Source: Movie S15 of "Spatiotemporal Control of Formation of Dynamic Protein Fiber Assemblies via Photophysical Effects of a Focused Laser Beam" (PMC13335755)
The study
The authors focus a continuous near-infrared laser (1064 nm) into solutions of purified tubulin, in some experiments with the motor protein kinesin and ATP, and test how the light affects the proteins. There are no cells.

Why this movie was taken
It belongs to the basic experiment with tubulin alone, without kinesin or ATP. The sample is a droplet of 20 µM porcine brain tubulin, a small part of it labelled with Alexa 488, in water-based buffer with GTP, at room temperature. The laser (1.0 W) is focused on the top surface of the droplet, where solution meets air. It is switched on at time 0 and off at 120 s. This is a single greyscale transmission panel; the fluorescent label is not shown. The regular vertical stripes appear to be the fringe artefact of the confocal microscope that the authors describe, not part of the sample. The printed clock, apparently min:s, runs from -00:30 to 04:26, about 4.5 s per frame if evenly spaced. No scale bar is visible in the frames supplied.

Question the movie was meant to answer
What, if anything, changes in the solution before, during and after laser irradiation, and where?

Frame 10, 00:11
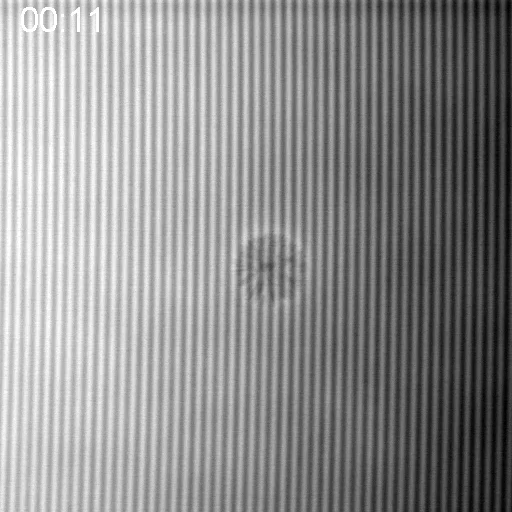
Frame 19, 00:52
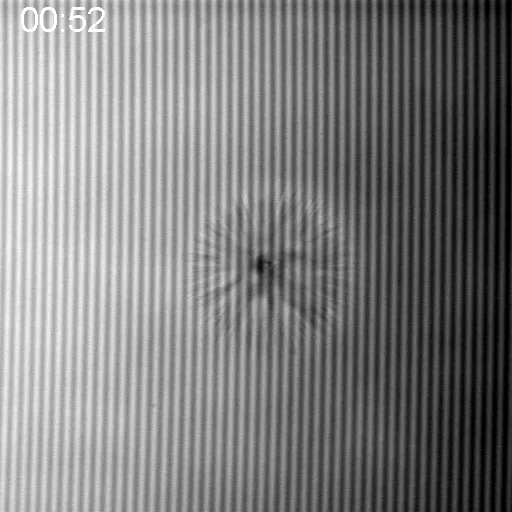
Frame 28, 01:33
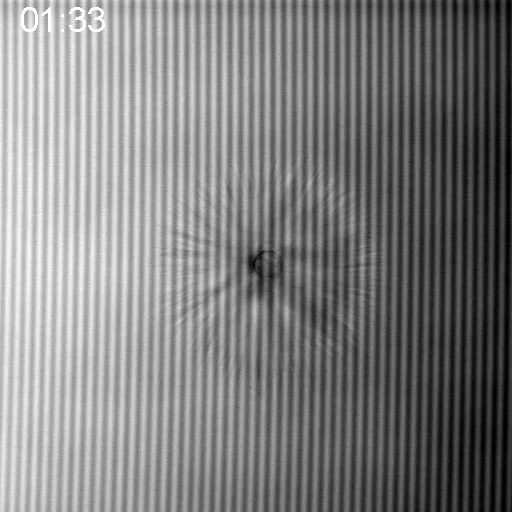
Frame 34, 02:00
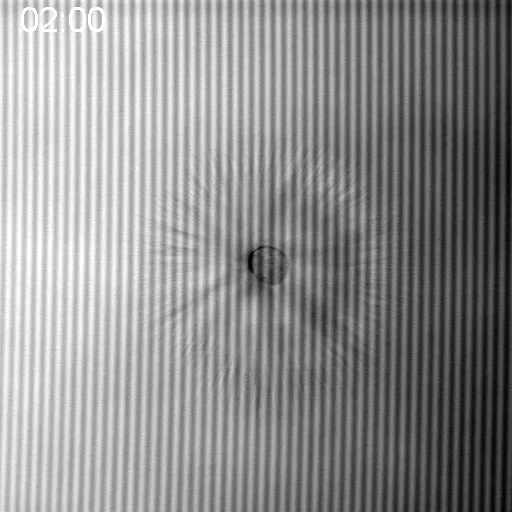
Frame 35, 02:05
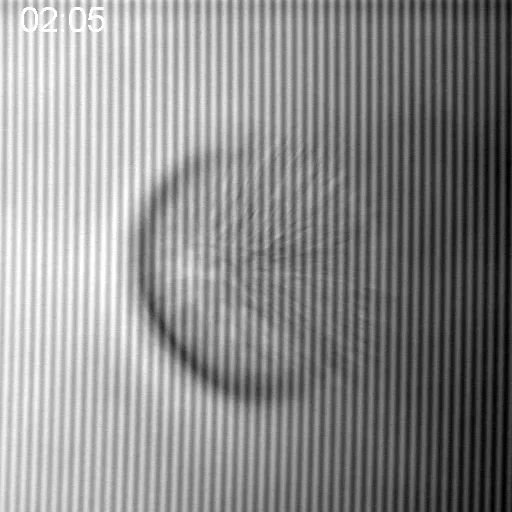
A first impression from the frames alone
Tubulin alone forms a spoked assembly that grows far beyond the laser focus. Frames: nothing is resolved before switch-on. A speck marks the focus at 00:01, a spoked patch exists by 00:11, and it keeps widening until 02:00 with a fairly even round front. Knowledge: a tight optical trap acts mainly near its focus, and this sample has no motors, seeds or stated stabiliser. Inference: material is captured or organised well outside the beam waist, by light scattered through the assembly, heat-driven flow, lateral transport in an adsorbed film, or radial polymerisation. Which of these acts is unresolved.

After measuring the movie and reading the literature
Laser-grown tubulin star: real, but already reported
In all three independent runs opened, a focused infrared laser made pure tubulin build a round patch far wider than the light spot, which is the source paper's own main result; the route by which protein collects so far from the focus is untested.

The observation is real in 3 of 3 independent runs. Before the laser the droplet surface is blank; a speck marks the focus about 2 s after switch-on, spokes follow at 6-11 s, and the patch widens until switch-off. Its radius ends near 37 um by the figure's scale bar, so it is about fifty times wider than the stated 1.4 um focus. Fluorescence of the same run shows tubulin filling a nearly perfect disc. A separate run between crossed polarisers shows a growing dark cross, the sign of fibres ordered around a centre; a 0.2 uM sample repeats the growth more slowly. S1, S2 and S15 count as one experiment.

It is also the source paper's central result. The text says the aggregate grows from the focus, exceeds 50 um and is much larger than the beam, and Fig. S1 plots its area.

What caused it is not seen here. Controls with buffer alone, another protein or assembly-blocked tubulin were not found, and no movie tracks flow. The best account is the authors' cooperative one: a warmed region wider than the patch favours polymerisation, and local concentration is needed because 0.2 uM tubulin should not assemble by heat alone. Heavy water cut the area about tenfold at 120 s, but it changes tubulin as well as heating. Guided light, surface-film transport and flow all remain possible. Electron microscopy shows tubes among amorphous protein, in samples made at the contact line.

Radial order without motors is known: tubulin in a heated, evaporating droplet forms radial microtubule spherulites (PMC7147791). Assembly outside a trap is known for gold particles (PMC9464242), and protein enrichment around a focus for lysozyme (PMC12087825).

One small addition remains, from 1 of 3 runs. In S2 the radius follows about 3.0 um times the square root of seconds, fitting five to nine times better than a straight line. The edge slows from about 45 to 10 um/min. Elongation at 20 uM should be roughly 1.4 um/min at 30 C, perhaps 7 if a 37 C calculation is scaled down (both my arithmetic). Early spreading is thus faster than ordinary elongation, late spreading only slightly. Results against a clean law: the same run in transmission gives exponent 0.41, S3 gives 0.42 and the 0.2 uM run 0.33-0.59. Areas also fall up to twofold below Fig. S1, which itself already shows near-linear area. I score this low: confirmed, already reported, mechanism open.

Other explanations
1. Spokes are single microtubules elongating steadily from the focus in 20 uM solution: unlikely (10%). The edge slows from about 45 to about 10 um/min. Elongation at 30 C would be about 1.4 um/min (constants in PMC9064298; my arithmetic). Against my own argument: PMC7147791 calculated about 60 um/min at 180 uM and 37 C; scaled in proportion that is up to about 7 um/min at 20 uM, so the late edge speed is near what warm elongation allows, and the early excess is about six- to thirtyfold depending on constants. Enriched tubulin would narrow it further.
2. Heat-driven or surface-tension-driven flow brings tubulin in: possible contributor (40%, not exclusive). For: weaker alignment in D2O; authors suggest convection. Against: no flow map; D2O also alters tubulin assembly (established knowledge).
3. Light guided or scattered outward extends the trap: possible contributor (20%). Authors cite Kudo et al. for colloids; gold particles show it, polymer particles not by the same route (PMC9464242). Untested here.
4. Denatured film: likely part of the core (50%), unlikely all (10%). Amorphous material and an insoluble remnant; but most of the 0.2 uM patch dissolves and tubes exist.
5. Focus, fringe or display artefact as the cause of the whole patch: under 2%.

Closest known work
PMC13335755 (source, opened): nearest; same observation and main conclusion. Left as new: only a description of edge speed, from one run.

PMC7147791 (opened in passages): porcine tubulin with GTP, no motors, no laser, evaporating at 37 C, gives radially aligned microtubule spherulites with a cross; temperature gradient not needed. Same: motor-free radial order, growth. Differs: 180 uM, whole-droplet heating, about 10 min delay, diameter growth about 0.6 um/s, mm scale.

PMC9464242 (opened in passages): gold particles assemble outside the focus by scattered light at glass/solution. Same: assembly beyond beam. Differs: metal, no polymerisation.

PMC12087825 (opened in passages): trapped lysozyme, about 3 um condensate and a concentrated domain probed 20 um away. Same: enrichment outside focus. Differs: 30 min, no fibres.

PMC9064298 (opened in passages): elongation constants. PMC12569677 (abstract opening only): trapped apoferritin condensates about 1.2 um; not extended.

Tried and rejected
Frame differences: unusable as a front measure because stripes and brightness drift. Texture radius: steps and a plateau, so S2 was used for growth law. First S3 area measure: nonsense before 20 s and single lobes later; replaced by a radial profile, exponent 0.42. Universal square-root law: rejected, a clean fit in only 1 of 3 runs. Earlier wording 'outruns elongation thirtyfold': narrowed to six- to thirtyfold after allowing for warmer constants. Searches for laser-nucleated tubulin beyond the source found none, limited to open PMC titles and abstracts.

